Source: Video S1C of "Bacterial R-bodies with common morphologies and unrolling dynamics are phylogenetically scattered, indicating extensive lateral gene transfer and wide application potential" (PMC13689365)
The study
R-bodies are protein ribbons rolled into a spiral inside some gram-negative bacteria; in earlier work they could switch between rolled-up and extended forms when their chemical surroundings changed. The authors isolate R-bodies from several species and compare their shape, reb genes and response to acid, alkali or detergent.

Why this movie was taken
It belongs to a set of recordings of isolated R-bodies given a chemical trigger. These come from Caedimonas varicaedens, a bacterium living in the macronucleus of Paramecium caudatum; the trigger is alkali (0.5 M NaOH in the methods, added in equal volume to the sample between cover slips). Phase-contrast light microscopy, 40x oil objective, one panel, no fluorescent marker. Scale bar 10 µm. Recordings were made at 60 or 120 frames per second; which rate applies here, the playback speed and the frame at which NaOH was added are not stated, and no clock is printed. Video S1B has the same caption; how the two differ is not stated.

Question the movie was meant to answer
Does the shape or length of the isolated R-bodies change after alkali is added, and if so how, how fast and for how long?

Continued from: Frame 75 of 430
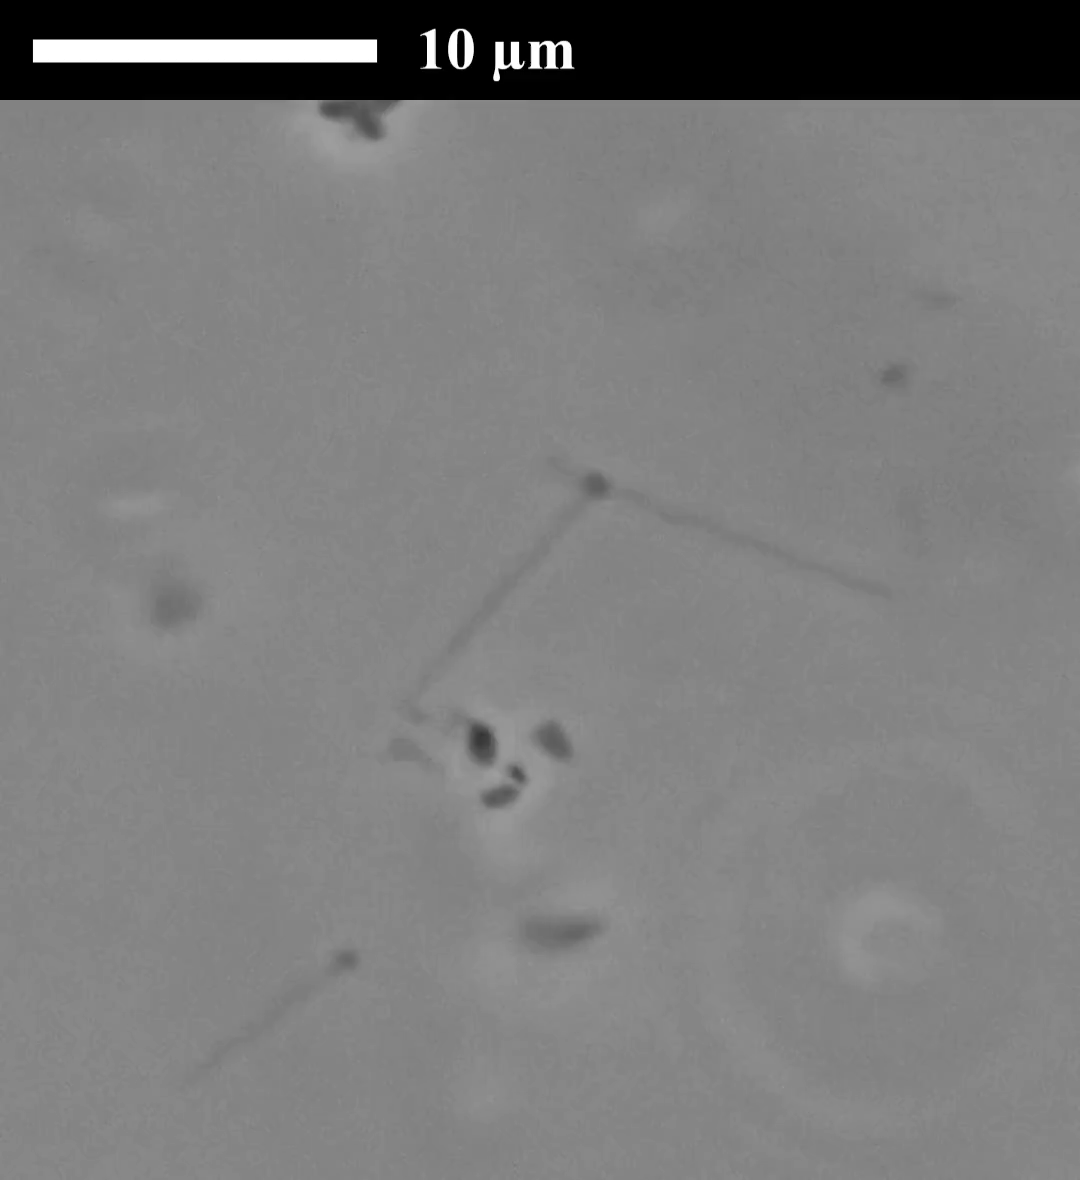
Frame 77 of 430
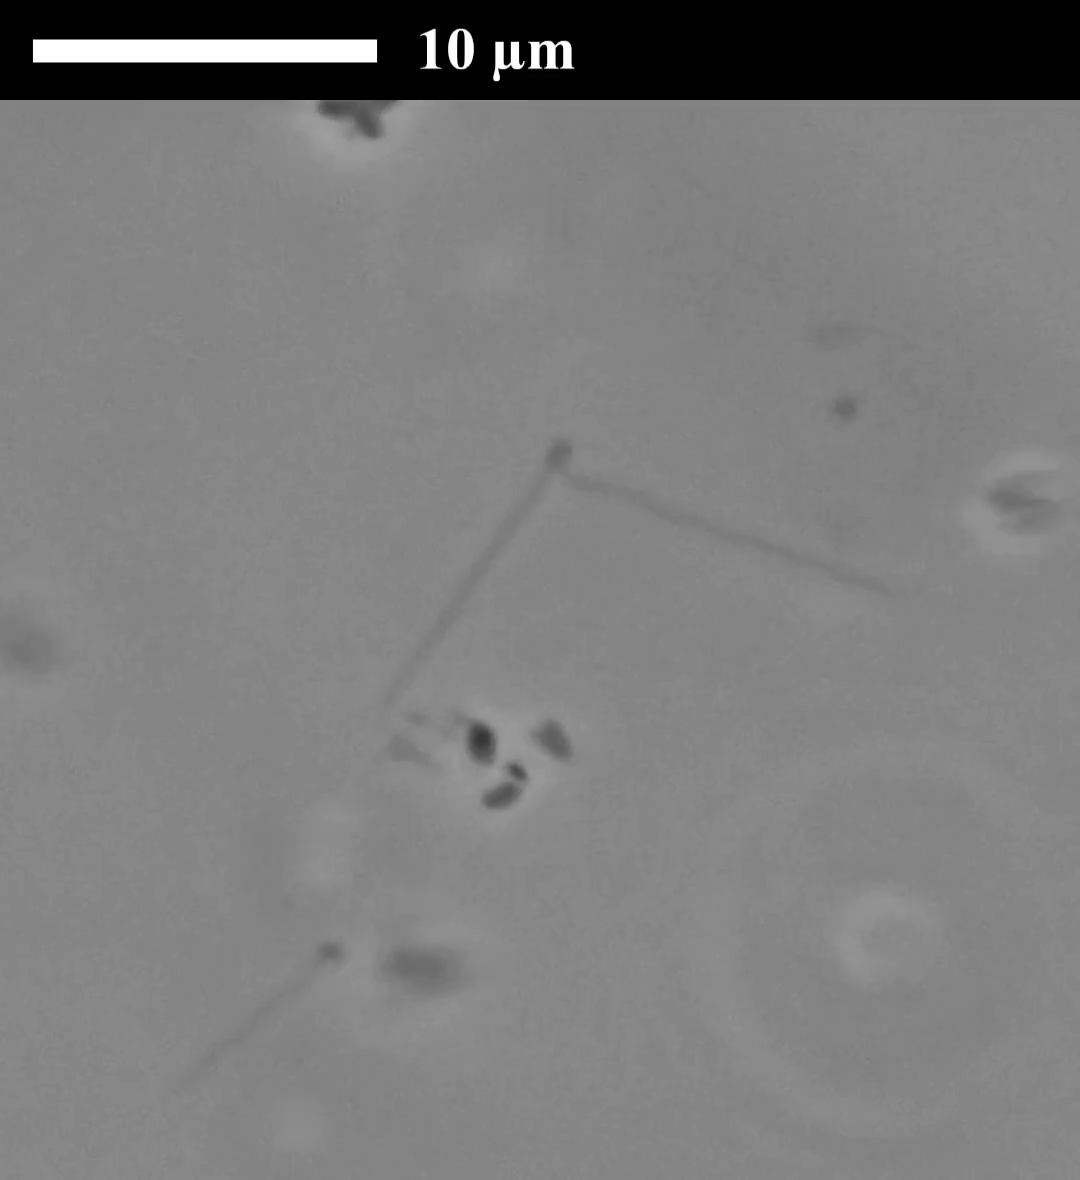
The two later R-bodies have nearly finished their fast release and now mostly move as extended ribbons. The second lengthens only slightly, from about 8.5 to 8.9 µm, near the uncertainty at its faint tip. Its knob travels about 1.4 µm and becomes paler and more oval, which could mean remaining coil is loosening or the roll is turning. The whole body also shifts with the fluid and pivots about 5° while staying straight, so the released ribbon is probably stiff along its length. Its tip now separates from the pale fragment, which stays behind and was therefore not part of it.

The third R-body is about 6 µm long with its knob still present, so any further gain is too small to be sure of.

The first ribbon keeps its line and far tip, but its near end is now hard to trace where the second crosses it, so its apparent loss of under 1 µm is probably overlap, not rewinding. The cluster remains compact.

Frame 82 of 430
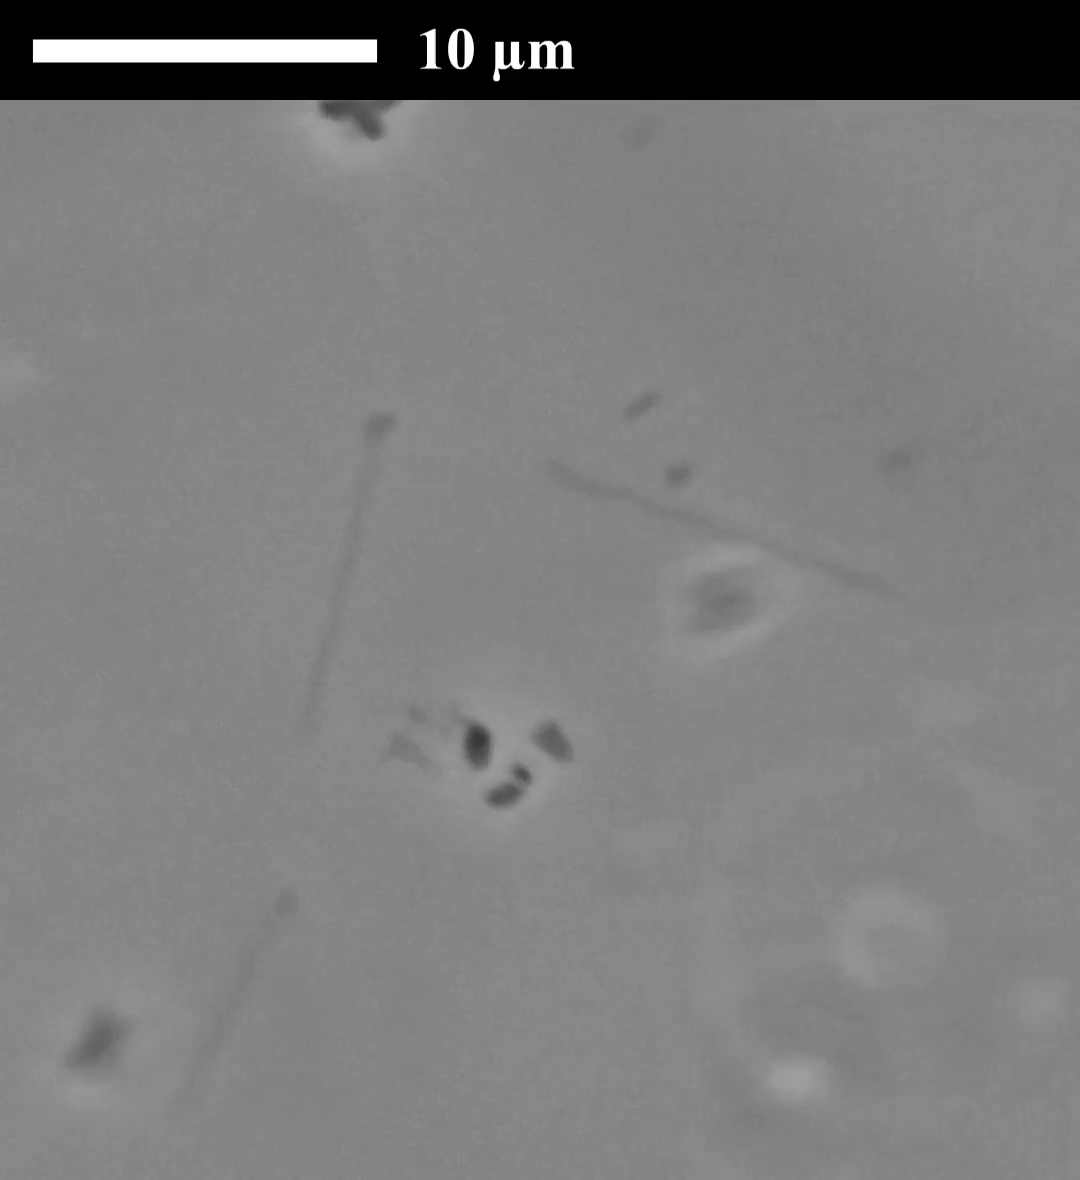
The third R-body probably releases more of its remaining coil, while the second mainly rides the flow as an extended ribbon. The third reaches about 6.8 µm from roughly 6 µm: its knob pales and moves about 0.8 µm away from the tail in the last frame, resembling the first R-body's late gain. Release therefore seems to come in unequal steps, though its tip is faint and passing debris hid part of the ribbon.

The second reaches about 9.3 µm, a possible slight gain, and its paler, broader knob shows that release is still incomplete. Both ribbons pivot about 20° in the same sense, with the knobs travelling farther than the tips, so uneven flow or drag at the surface probably turns them.

The first ribbon remains in place at about 10.8 µm once the second leaves it, confirming that its apparent loss was overlap and showing no lasting attachment between them. It is probably held to the glass. None rewinds, and the cluster stays compact.

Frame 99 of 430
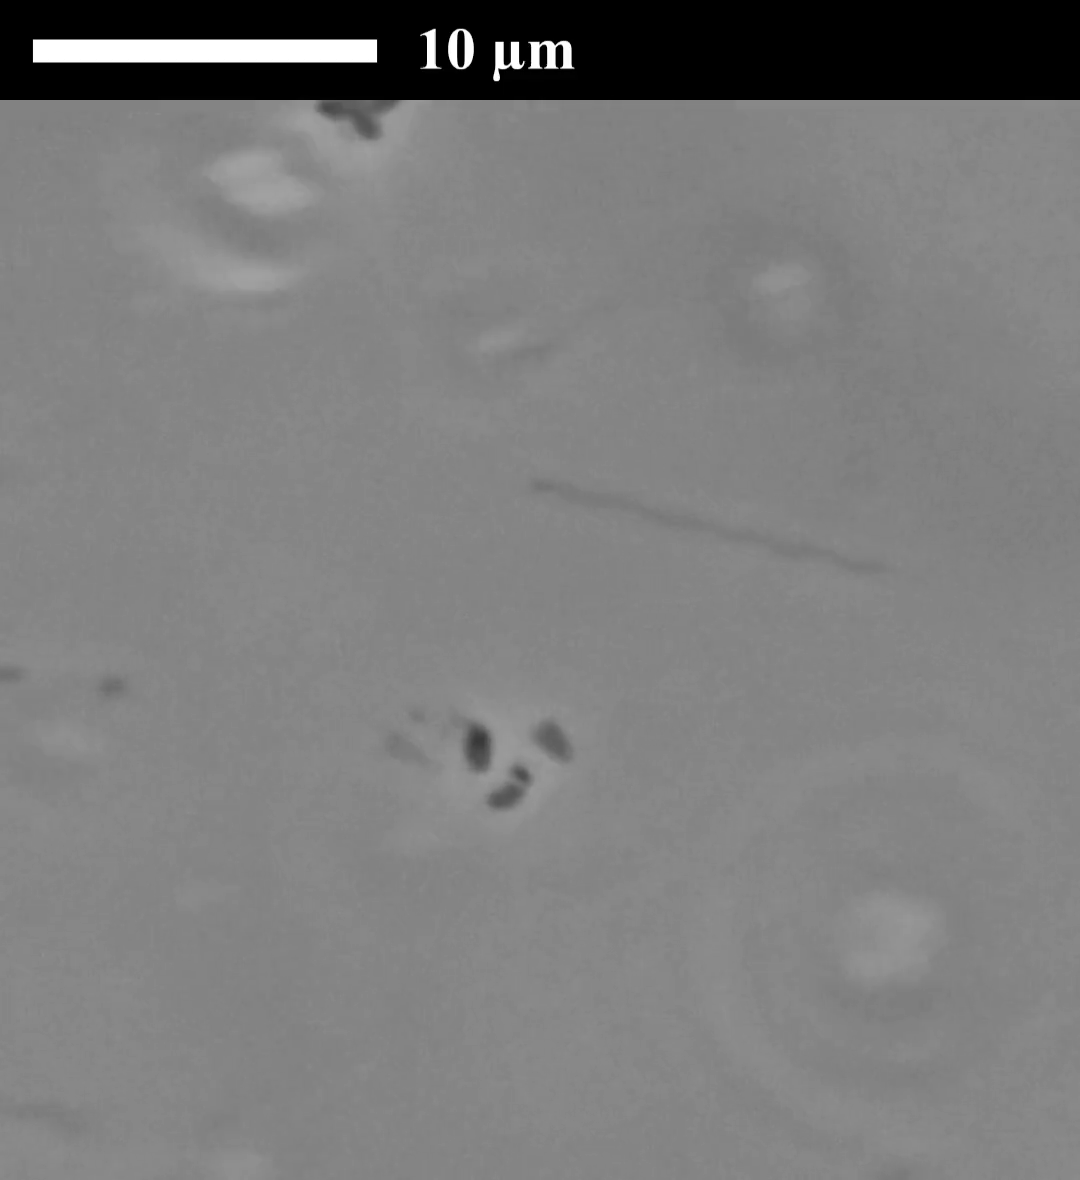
The R-bodies' burst of extension is over, and flow now moves the released ribbons without visibly changing them. The third stays near 7 µm while it can be measured, and the second near 9.3 µm, with a knob still on each, so their releases have stalled or are too slow to detect. Both drift downstream, turning tens of degrees in the same sense, and slide out across the edge of the field still straight: the second at frames 89 to 91, the third from frame 93, knob first. They leave intact rather than dissolving, though their later fate cannot be followed.

The first R-body holds at about 10.8 µm over these 17 frames (0.14–0.28 s if none were dropped), so alkali has not made it rewind or break up in that time. It swings about 7°, its ends moving in opposite directions, while debris drifts past. It is therefore probably attached near its middle rather than along its whole length, and stiff enough to turn as one piece.

The cluster sends out no ribbon, but its dense oval body has slowly lengthened, from about 1.0 µm at the start to 1.3 µm now, while staying equally dark. The change is gradual, with no burst. It is probably a short body tipping flat into the focal plane, although slight loosening of a coil cannot be excluded.

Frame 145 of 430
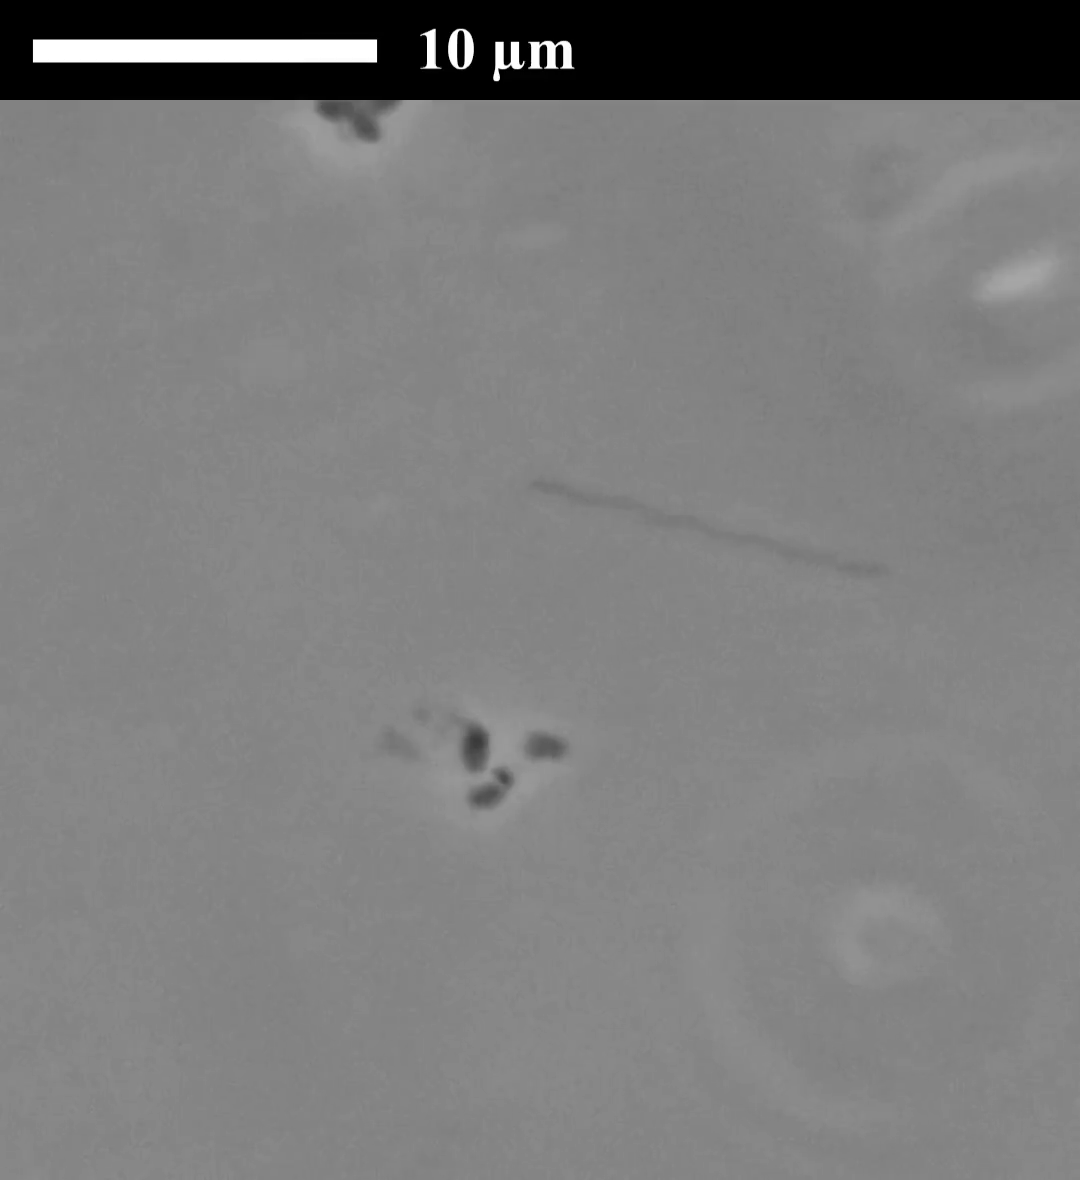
The first R-body holds its extended form: its length is steady at about 10.8 µm across these 46 frames (0.4–0.8 s if none were dropped), with no detectable rewinding, fragmentation or further lengthening. The ribbon has probably settled into a new packing that persists for now in alkali; whether it lasts, and whether it could rewind, is open, because nothing shows the pH being lowered.

The ribbon has also stopped swinging, with both ends nearly fixed while other material still passes. It may have gained more contacts with the glass than the single middle attachment I suggested, or the flow near the surface may have weakened.

Several thin, straight filaments, about 8 µm long where measurable, drift through between frames 108 and 128. They match the extended R-bodies in length and straightness and are probably others released upstream, although they are faint and carry no clear knob.

The cluster sends out no ribbon. One member rotates about 40°, and the two-part piece shifts about 0.5 µm as a unit, supporting linked fragments. The dense body stops lengthening at about 1.3 to 1.4 µm, so it has not begun the kind of release seen in the isolated rolls. These members are loosely held but still compact, probably resistant or not intact R-bodies.

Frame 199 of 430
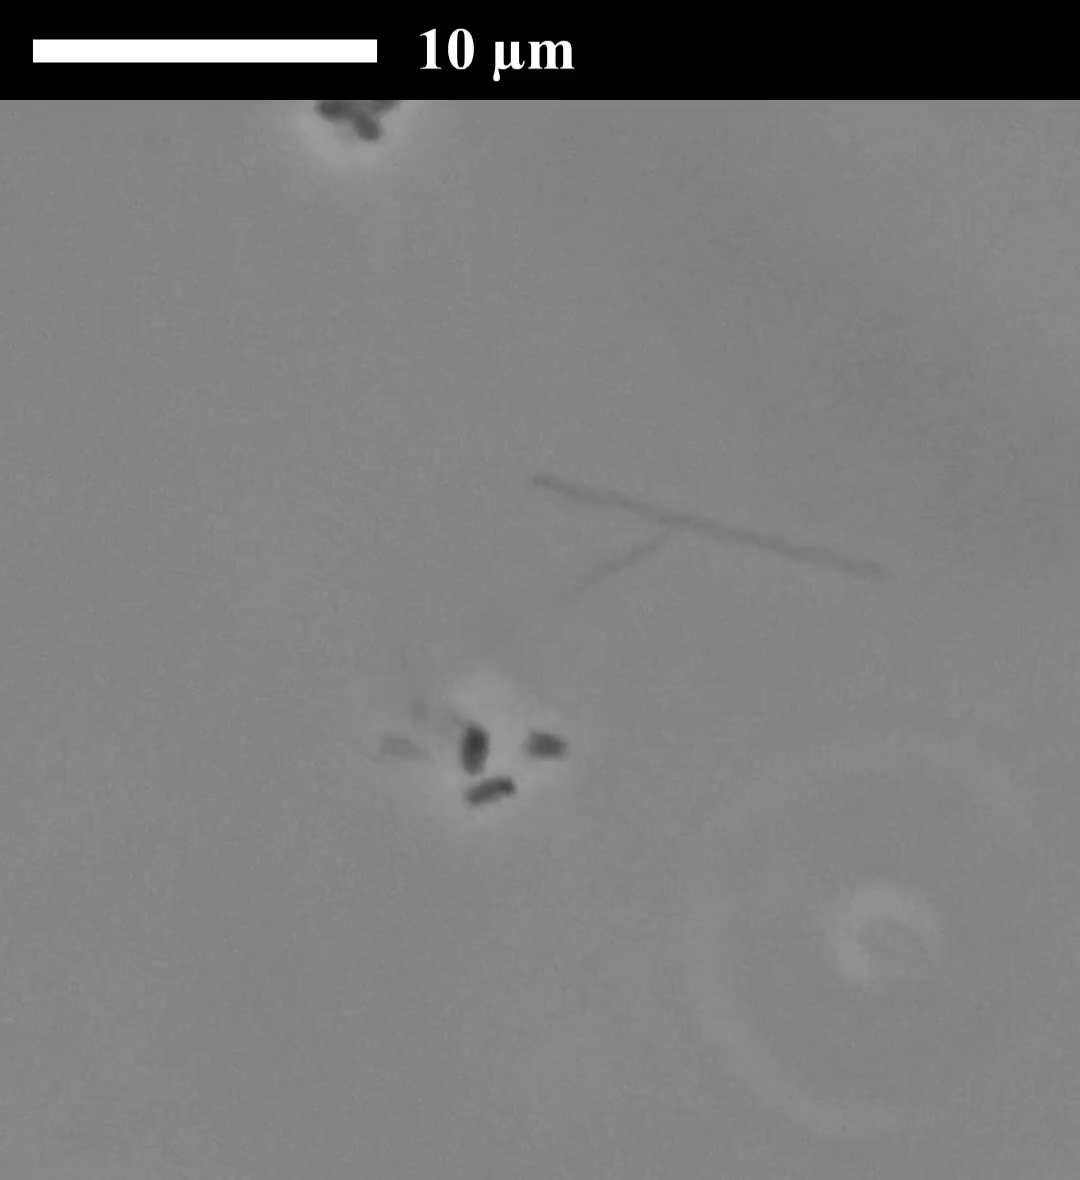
The first R-body stays extended while a second ribbon drifts across it, supporting extension beyond the three rolls followed here. The first keeps its length of about 10.8 µm and its place through these 54 frames (0.45-0.9 s if none were dropped), now 1.1-2.2 s after its release, without rewinding or breaking up.

The new filament enters from upstream by frame 190, straddles the first ribbon near its middle at frames 194 to 197, with about 7 µm of it visible, and by frame 199 only its trailing end still touches the ribbon's outline. It advances at a steady pace through the crossing and the first ribbon is not displaced, so it is probably an extended R-body gliding past at another depth. The Y-shaped junction is therefore overlap, not a strand splitting off or two ribbons joining.

In the cluster, the two-part piece straightens from a bent shape into a rod about 1.4 µm long without gaining length. It is probably two fragments pivoting on a flexible link, not a coil releasing ribbon. The dense body stays near 1.3 to 1.4 µm.

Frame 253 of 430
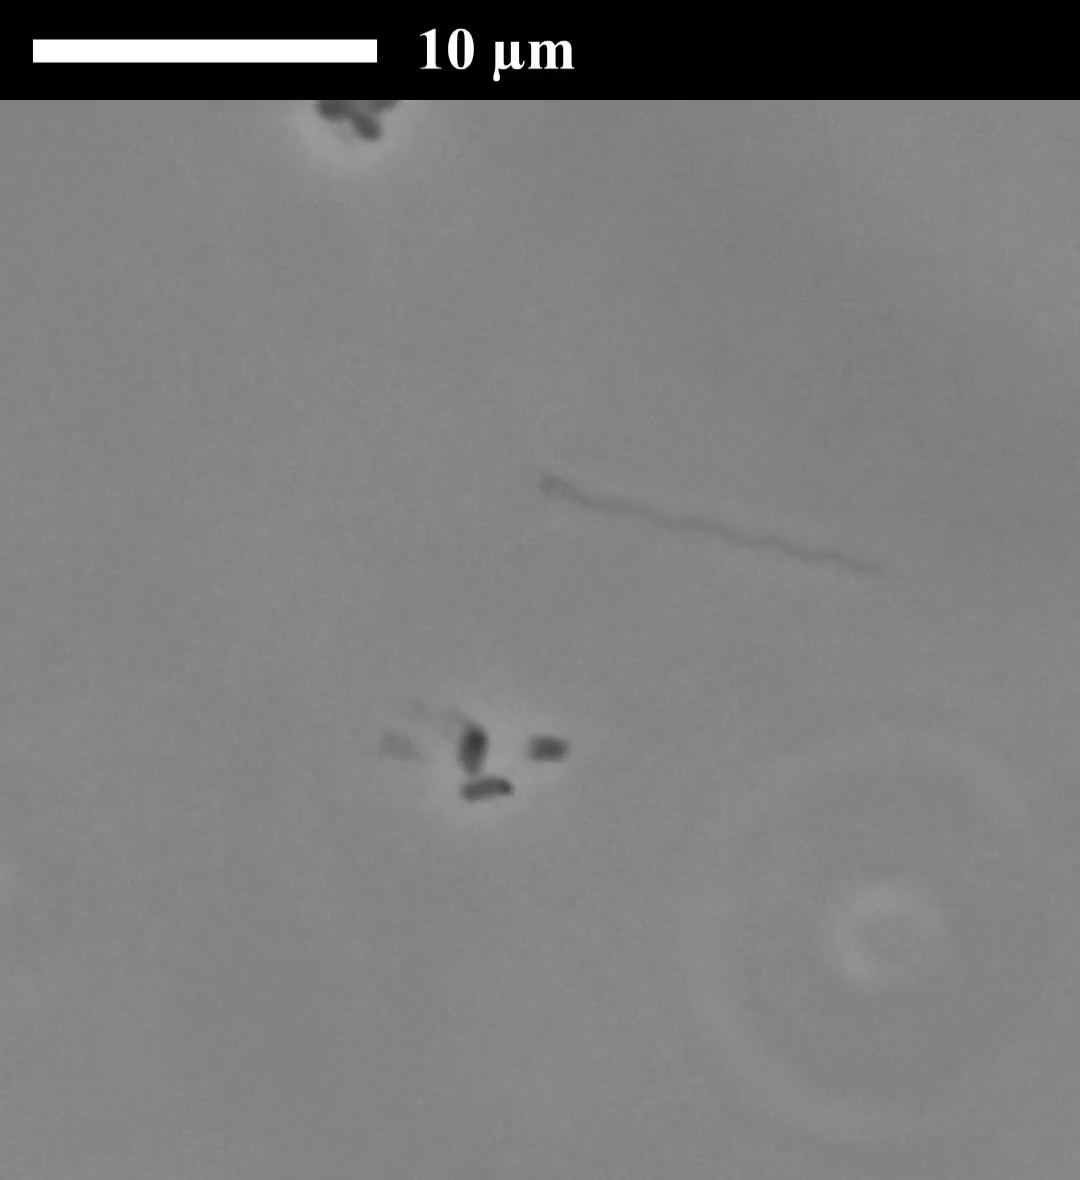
The first R-body begins to contract from one end. Its length holds at about 10.8 µm until about frame 235, then falls steadily to about 10.4 µm by the end of this interval; the loss is small but exceeds the scatter of about 0.1 µm seen over the previous hundred frames. Most of it comes at the end nearer the cluster, which draws inward, grows denser and bends into a small hook, while the far end barely moves. This is the end that carried the last unreleased knob of coil. The ribbon's gentle undulations are no stronger than before, so general buckling does not explain the shortening. Ribbon there may be packing into a shorter form, or strong alkali may be altering the Reb proteins where the tube is weakest. It is now about 1.5-3.1 s past release if no frames were dropped, without fragmentation.

The visiting filament continues downstream, lying well clear of the first ribbon by about frame 204, and the first ribbon was not displaced, which confirms overlap rather than splitting.

The cluster's two-part rod rotates slightly, but none of its dense members extends, which strengthens the case that they are resistant or not functional R-bodies.

